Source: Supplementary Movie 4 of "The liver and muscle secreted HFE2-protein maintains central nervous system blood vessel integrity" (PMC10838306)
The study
The authors ask whether HFE2, a protein made mainly by liver and muscle and found in blood serum, has any role in the barrier between blood and brain in mice. They remove the Hfe2 gene from the liver and follow a fluorescent tracer injected into the blood.

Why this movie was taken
It compares four groups of living, anaesthetised mice by multiphoton imaging through a window over the parietal cortex, after tail-vein injection of 70 kDa Texas Red-dextran. Top left: Hfe2fl/fl (control). Top right: Hfe2ΔAlb-cre (born without liver Hfe2). Bottom left: AAV8-GFP (control virus). Bottom right: AAV8-Alb-cre (virus deleting liver Hfe2 in adult Hfe2fl/fl mice). Each image is a maximum projection of a z-stack (10 µm steps). Green is the dextran signal; red marks vessel regions excluded from measurement, so labelled vessels look orange or yellow. Each blue circle marks the background region. A red dot moves along the 0 to 40 min time bar. Scale bar 50 µm.

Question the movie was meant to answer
Where is the tracer over 40 min, inside or outside the vessels, and does this differ between groups?

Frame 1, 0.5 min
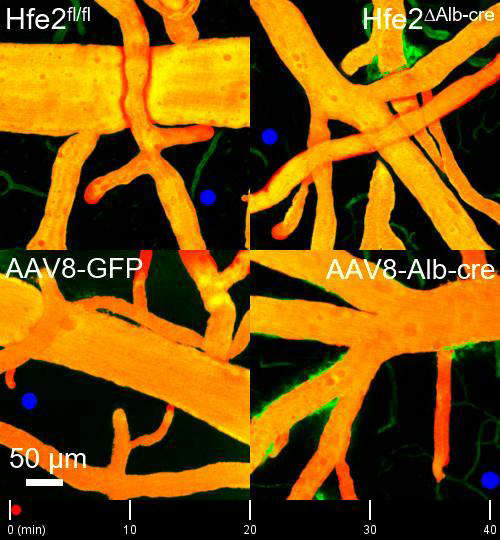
The cortical surface vessels here carry blood over the parietal cortex, sending branches down to a network of fine capillaries. Their endothelial cells normally form a barrier, with tight junctions sealing the gaps between cells and little vesicle transport across them, supported by pericytes and astrocyte endfeet. A 70 kDa dextran should therefore stay in the plasma for a long time. HFE2 (hemojuvelin) is best known as a BMP co-receptor controlling iron through hepcidin [PMC4026703]. Deleting it only in hepatocytes asks whether a liver product, perhaps the serum form, helps maintain this distant barrier; the virus separates adult need from developmental effects.

Half a minute into imaging, dextran fills the large vessels in all four mice, so they are perfused. The dark spots over the lumens, some more than 10 µm wide, are too large and sharp for red cells in fast flow; they are more probably cells attached to or lying over the wall. Most tissue between vessels is dark. Thin, faint unmasked threads are capillaries still holding tracer, not leak. In both liver-deleted mice, however, ragged dextran signal already hugs certain walls, near a branch point in Hfe2ΔAlb-cre, and in AAV8-Alb-cre along the lower branches and beneath the trunk where the slender branch leaves. Controls show little of this, beyond a faint haze in AAV8-GFP. This suggests early focal leakage, though imperfect masking could contribute; spread over time would support leakage.

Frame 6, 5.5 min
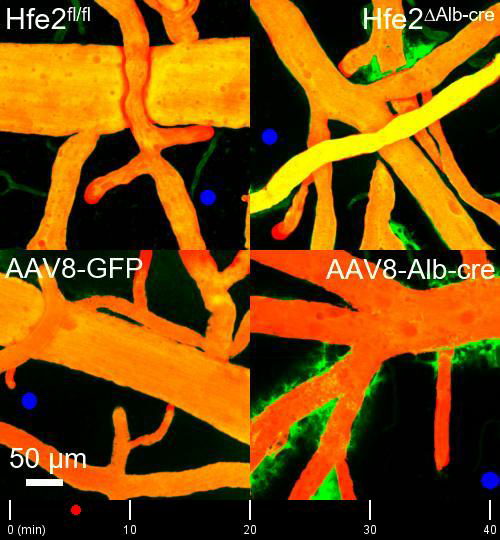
Dextran is now escaping from the blood in both liver-deleted groups, so the early wall signal was leakage rather than poor masking. In AAV8-Alb-cre, thin fringes along the lower branches have grown into feathery zones reaching roughly 20 µm from the walls and entering the fork between them, and the small wedge beyond their next branching fills abruptly between 3.5 and 5.5 min. Tracer probably enters the perivascular space, then moves slowly through narrow gaps between cells. Leakage is patchy: the slender side branch stays clean away from the trunk, suggesting local endothelial failure, although junctional opening and vesicle transport cannot be separated here.

The trunk of this mouse behaves differently: its lumen and the tracer beside it brighten together to about 3.5 min, then fall together, so a depth change probably adds to that swing. The left branches and the capillaries dim, perhaps through falling plasma tracer, while tissue signal beside the lower branches still rises; that growth is therefore not a general brightening. In Hfe2ΔAlb-cre, the branch-point leak intensifies and a second appears beside a lower vessel. One vessel's abrupt brightening there, by 1.5 min, stays largely within its walls, so by itself it is not leakage. Both controls retain their tracer without visible spread.

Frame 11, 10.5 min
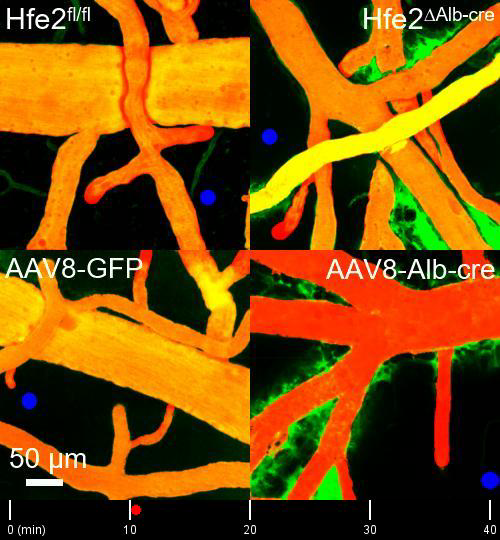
Dextran is leaking at new places in both liver-deleted mice, and it now outlines the tissue it enters. In Hfe2ΔAlb-cre, the small leak beside the lower vessel is joined within about two minutes by tracer along the neighbouring thick vessel and in the wedge beyond, which goes from dark to intense between 5.5 and 7.5 min. By 9.5 min the fronts between the two vessels have merged across the gap. Such rapid filling suggests either several failing wall segments or tracer tracking along perivascular or subpial space from a leak outside the field.

The tracer flows around rounded voids roughly 10-15 µm wide, probably cell bodies that exclude it, so much of it appears to be extracellular. From 7.5 min a ragged patch also appears where the brightest vessel crosses the thick one. In AAV8-Alb-cre, the fringes likewise become lacy, and tracer enters the previously dark upper fork from about 7.5 min, while the slender side branch still holds. Its lumens keep dimming as this outside signal spreads, though a focus change remains possible.

Controls still contain their tracer: at 8.5 min one AAV8-GFP junction and the large vessel brighten, but inside their walls, so more luminal signal alone does not produce leakage.

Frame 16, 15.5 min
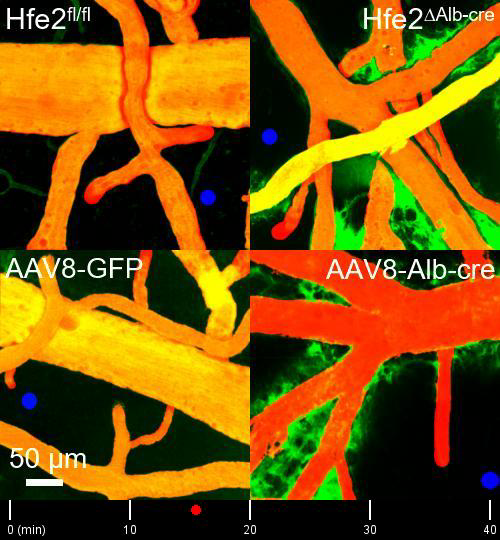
Liver-deleted vessels go on leaking, and in Hfe2ΔAlb-cre tissue compartments that had stayed dark are now breached. Tracer appears between the two lower vessels at about 12.5 min and fills much of that gap by 15.5 min, advancing from the field edge with a fibrous front. Over the same minutes it fills the cleft between the upper branch and the brightest vessel, also from the field edge. That direction suggests sources just out of view or spread along perivascular or subpial space. A smoother haze higher in the lower gap, beneath the brightest vessel, may be a separate, deeper leak. The ragged patch where the brightest vessel crosses the thick one grows, probably leaked tracer lying over the wall.

The rounded voids in the older wedge remain dark after five more minutes, supporting cells that exclude extracellular dextran. In AAV8-Alb-cre, a new leak opens beneath the middle left branch from about 14.5 min. The jump in tracer under the trunk at 15.5 min comes with a brighter trunk lumen, so a focus change probably contributes there.

Both controls remain tight. The large AAV8-GFP vessel and a faint, even haze around it brighten in one step at 14.5 min, then hold; leakage would build up from the walls, so this is probably scattered light or a change in depth or gain.

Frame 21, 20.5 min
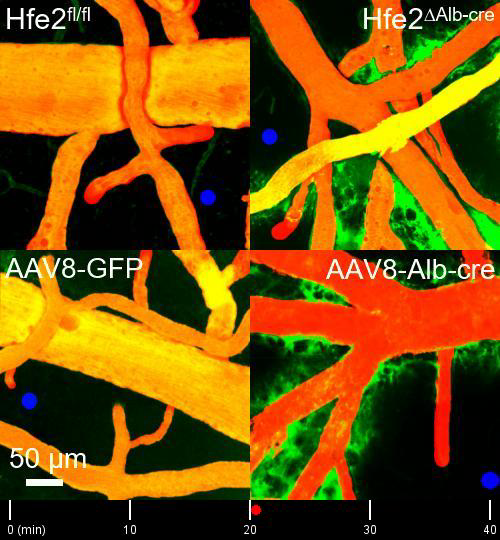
Escaped tracer is now redistributing through the tissue as well as accumulating. In Hfe2ΔAlb-cre, dextran fills the dark pocket between the two lower vessels within about three minutes, while the intense pool near the field edge peaks at 17.5 min and loses almost a third of its signal by 19.5 min. By 20.5 min the gap holds a dimmer, more even, fibrous signal, as expected if tracer diffuses through extracellular space faster than the leak refills the pool. The neighbouring wedge hardly changes, so a focus shift across the whole field is unlikely to explain the loss. From about 18.5-19.5 min, tracer outlines the short side branch to the left, probably spreading along its outer wall, though a new leak there is possible.

In AAV8-Alb-cre, tracer extends along the underside of the middle left branch, a stretch that had stayed mostly dark, while the fork between the lower branches begins to pale. The slender branch gains a faint rim along one wall near the leaking trunk.

Both controls still retain their dextran, with no visible spread despite bright lumens; the even AAV8-GFP haze stays flat.

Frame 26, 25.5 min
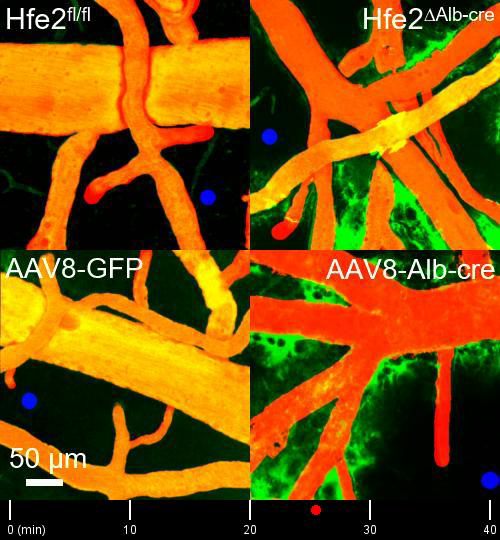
Leak and spread now compete from place to place. In Hfe2ΔAlb-cre, the pool between the two lower vessels brightens again near the field edge from about 21.5 min and regains its earlier level by 24.5 min, so its fading was not lasting depletion; renewed entry is the simplest reading, though a local depth change remains possible. Dextran drains from the branch point, losing over half its signal on one side, and dims slightly beyond the thick vessel, probably through dispersal.

The brightest vessel dims abruptly at about 24.5 min, while the ragged patch at its crossing stays brighter than the adjoining lumen, supporting leaked tracer over the wall. Such sudden dimming in one vessel is unlikely to be plasma clearance.

In AAV8-Alb-cre, dextran beneath the middle left branch nearly doubles and surrounds more cell-sized voids, extending roughly 40 µm from the wall. Tracer in the fork between the lower branches fades even in unmasked tissue, so dispersal or a depth change is at work there, although the vessel mask also swallows one bright patch along the branch. Tissue around the distal slender branch stays dark, consistent with slow spread.

Both controls remain tight, even as the bright AAV8-GFP junction dims.

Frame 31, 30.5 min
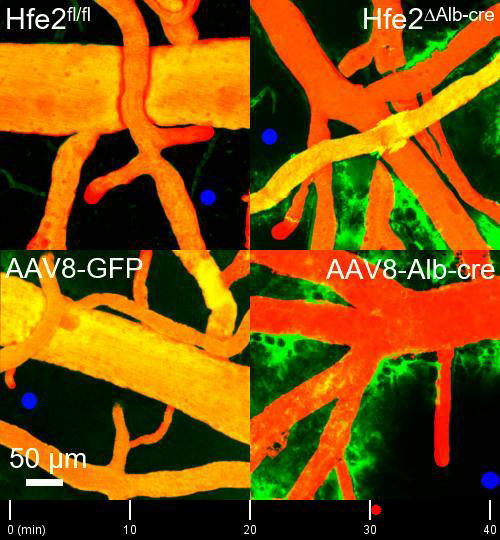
AAV8-Alb-cre vessels go on losing dextran, and tracer already outside them is evening out. Beneath the trunk, tracer becomes lacier around cell-sized voids and its front reaches about 30 µm. The slender branch's wall facing the lower branches now carries a ragged dextran edge, which has brightened by almost half while the rest of that lumen has not, so this is not a focus effect. Tracer is probably spreading along the branch from the leaking trunk, though failure of the branch's own wall is possible. Its distal part still borders dark tissue. In the upper fork, the bright patch fades while paler tissue gains tracer, leaving the average unchanged, as dispersal would; the fork between the lower branches simply loses signal. Tracer beneath the middle left branch holds steady.

In Hfe2ΔAlb-cre, the pool between the lower vessels stays bright until about 28.5 min, then fades, while the upper part of the same gap gains signal, so tracer probably moves up it. The branch-point pocket on one side nearly empties. Across the main vessel, tracer now outlines a small hook-shaped vessel in tissue that had been dark. The brightest vessel flares at 27.5-28.5 min and dims again as the pool fades, yet neighbouring lumens barely change, so neither swing reads simply as leakage or plasma clearance.

Both controls still retain tracer, with no outward spread.

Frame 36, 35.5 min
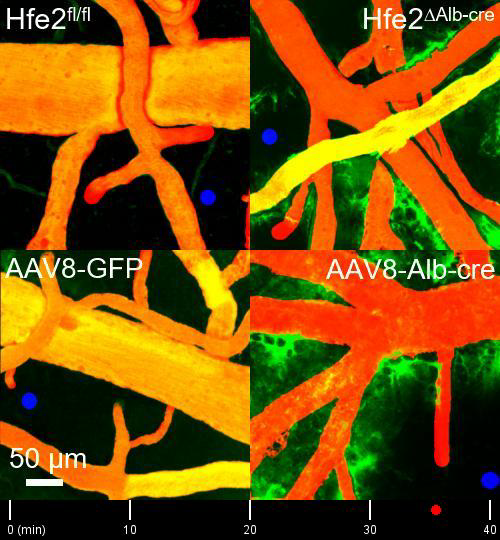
Older pools of tracer disperse while new tissue is still being reached in both liver-deleted mice. In Hfe2ΔAlb-cre, the pool between the two lower vessels loses nearly two thirds of its signal, fading to a dim haze by 35.5 min; the haze higher in that gap fades much less. Tracer in the neighbouring wedge thins to a lace around more cell-sized voids, consistent with extracellular dextran spreading sideways or deeper, though a small depth change could also expose different cells. The brightest vessel intensifies as this pool fades, so more tracer signal in that lumen does not refill the pool. Meanwhile tracer around the small hook-shaped vessel spreads into a fibrous patch across tissue that had been dark, which points to a late leak or to tracer arriving along that vessel.

In AAV8-Alb-cre, dextran beneath the trunk gathers further, its front moving from about 30 to 35-40 µm. The upper fork continues to even out, and tracer beneath the middle left branch stays constant, so supply and dispersal may balance there. The slender branch keeps its ragged edge, but tissue around its distal part remains dark.

Both controls still hold their tracer. One lower AAV8-GFP limb brightens sharply up to its junction, perhaps from altered flow or depth, without any halo outside its wall.

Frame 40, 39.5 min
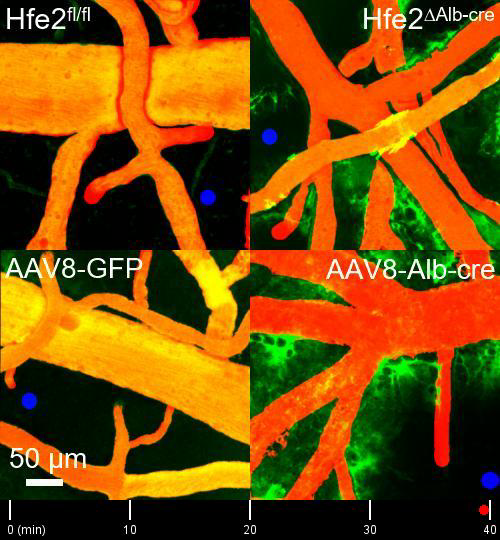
Leakage has not stopped: in Hfe2ΔAlb-cre, dextran enters one more dark strip of tissue beside an upper vessel at the field edge, brightening several-fold between 35.5 and 39.5 min, probably from a source just out of view. Older pools thin unevenly. Tracer beyond the thick vessel and beside the branch point loses about a fifth of its signal, while the haze high in the lower gap and the lace around cell-sized voids fade by a tenth or less. The brightest vessel dims between 37.5 and 39.5 min, first in its lower half and then beyond the crossing. The ragged patch there keeps its signal, strengthening the case for leaked tracer lying over the wall. Local flow, or a tilt in depth, could dim one vessel in sequence; plasma clearance should affect its neighbours too.

AAV8-Alb-cre has reached a near-steady state, its total tissue signal no longer growing; tracer stays below the trunk and tissue around the distal slender branch stays dark. Both controls end with dextran inside their vessels.

Over 40 min, then, only the mice lacking liver Hfe2 leak, in patches. Adult deletion is enough in the mouse shown, so the defect need not be developmental. Whether lost serum HFE2 or altered iron handling weakens the endothelium, and by which route tracer crosses, cannot be read here.

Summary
Endothelial cells of cortical vessels normally keep a 70 kDa dextran in the plasma, and both control mice do so throughout. Hepatocyte Hfe2 deletion, whether from birth or in the adult, is accompanied by patchy escape. At 0.5 min, tracer already hugs some walls in both deleted mice. By 10.5 min, it fills wedges beside the thick vessel in Hfe2ΔAlb-cre and forms lacy fringes in AAV8-Alb-cre. Rounded voids, probably cells excluding tracer, suggest that much of it is extracellular. By 15.5 min, tracer enters the gap between the two lower Hfe2ΔAlb-cre vessels, which then fills, fluctuates and fades to haze by about 35.5 min. New sites keep opening there: a patch around a small hook-shaped vessel from about 20 min, and a strip beside an upper vessel in the last four minutes. AAV8-Alb-cre tracer appears beneath the middle left branch from 14.5 min, advances below the trunk from about 20 to 40 µm between 20.5 and 39.5 min, and runs along one wall of the slender branch by 30.5 min. Its total then levels off at about 35 min. Older pools fade and even out, probably by dispersal, though depth shifts could contribute.

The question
The movie clearly answers where visible tracer goes in these four fields. Both controls keep dextran inside their vessels from 0.5 to 39.5 min, even where lumens brighten; a faint AAV8-GFP haze steps up with its lumens at 14.5 min and then stays flat, unlike a leak. Both liver-deleted mice show tracer outside, at a few walls at 0.5 min, widely by 10.5 min and still at 39.5 min. Adult deletion is therefore sufficient to produce this difference in the mouse shown. The movie only partly supports a general group effect, because it shows one field per group, and masking, projection and possible focus shifts prevent reliable leak rates. It does not show how liver HFE2 acts, or whether tracer crosses through junctions or vesicles. Companion movies from the same study offer a lead: vessels leak with RGMa but not with RGMa plus HFE2, nor with RGMa after neogenin deletion driven by Tie2-creERT2. Loss of serum HFE2 might therefore leave RGMa acting unopposed on endothelial neogenin, which this movie alone cannot test.

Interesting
First, leakage is patchy: the distal slender AAV8-Alb-cre branch borders dark tissue throughout while the trunk leaks. Vessel types may differ in their dependence on liver HFE2; loss of another blood-borne signal, apolipoprotein M, raises albumin transfer in arterioles [PMC6877292]. I am confident of the pattern, not the cause. Arteriole and venule markers, with electron microscopy of junctions and vesicles, would test it.

Second, tracer spreads slowly. A published brain diffusion coefficient for 70 kDa dextran, 0.75 × 10⁻⁷ cm²/s [PMC5578736], predicts a typical one-dimensional spread near 65 µm in five minutes, yet the early AAV8-Alb-cre fringes reach only about 20 µm. A weak source, perivascular or subpial confinement, or loss of dilute tracer below visibility could explain this. Bright, branched foci beneath the trunk, which strengthen from 20.5 to 35.5 min, might also be macrophages holding dextran; border macrophages scavenge fluid-borne material through CD206 [PMC12713129]. My confidence in uptake is low; fixable dextran with CD206 and IBA1 staining would test it.

Third, AAV8-Alb-cre left-branch lumens lose about 70% of their displayed signal by 10.5 min, against about 15% in Hfe2fl/fl, and the Hfe2ΔAlb-cre trunk loses about half over 40 min, against about a fifth. Faster plasma loss, perhaps through leakage elsewhere, is possible. In AAV8-Alb-cre, however, the trunk first brightens, and its lumen and adjoining tissue later jump together at 15.5 min, so a focus change probably contributes. Serial blood sampling and tracer measurements in other organs would separate these.

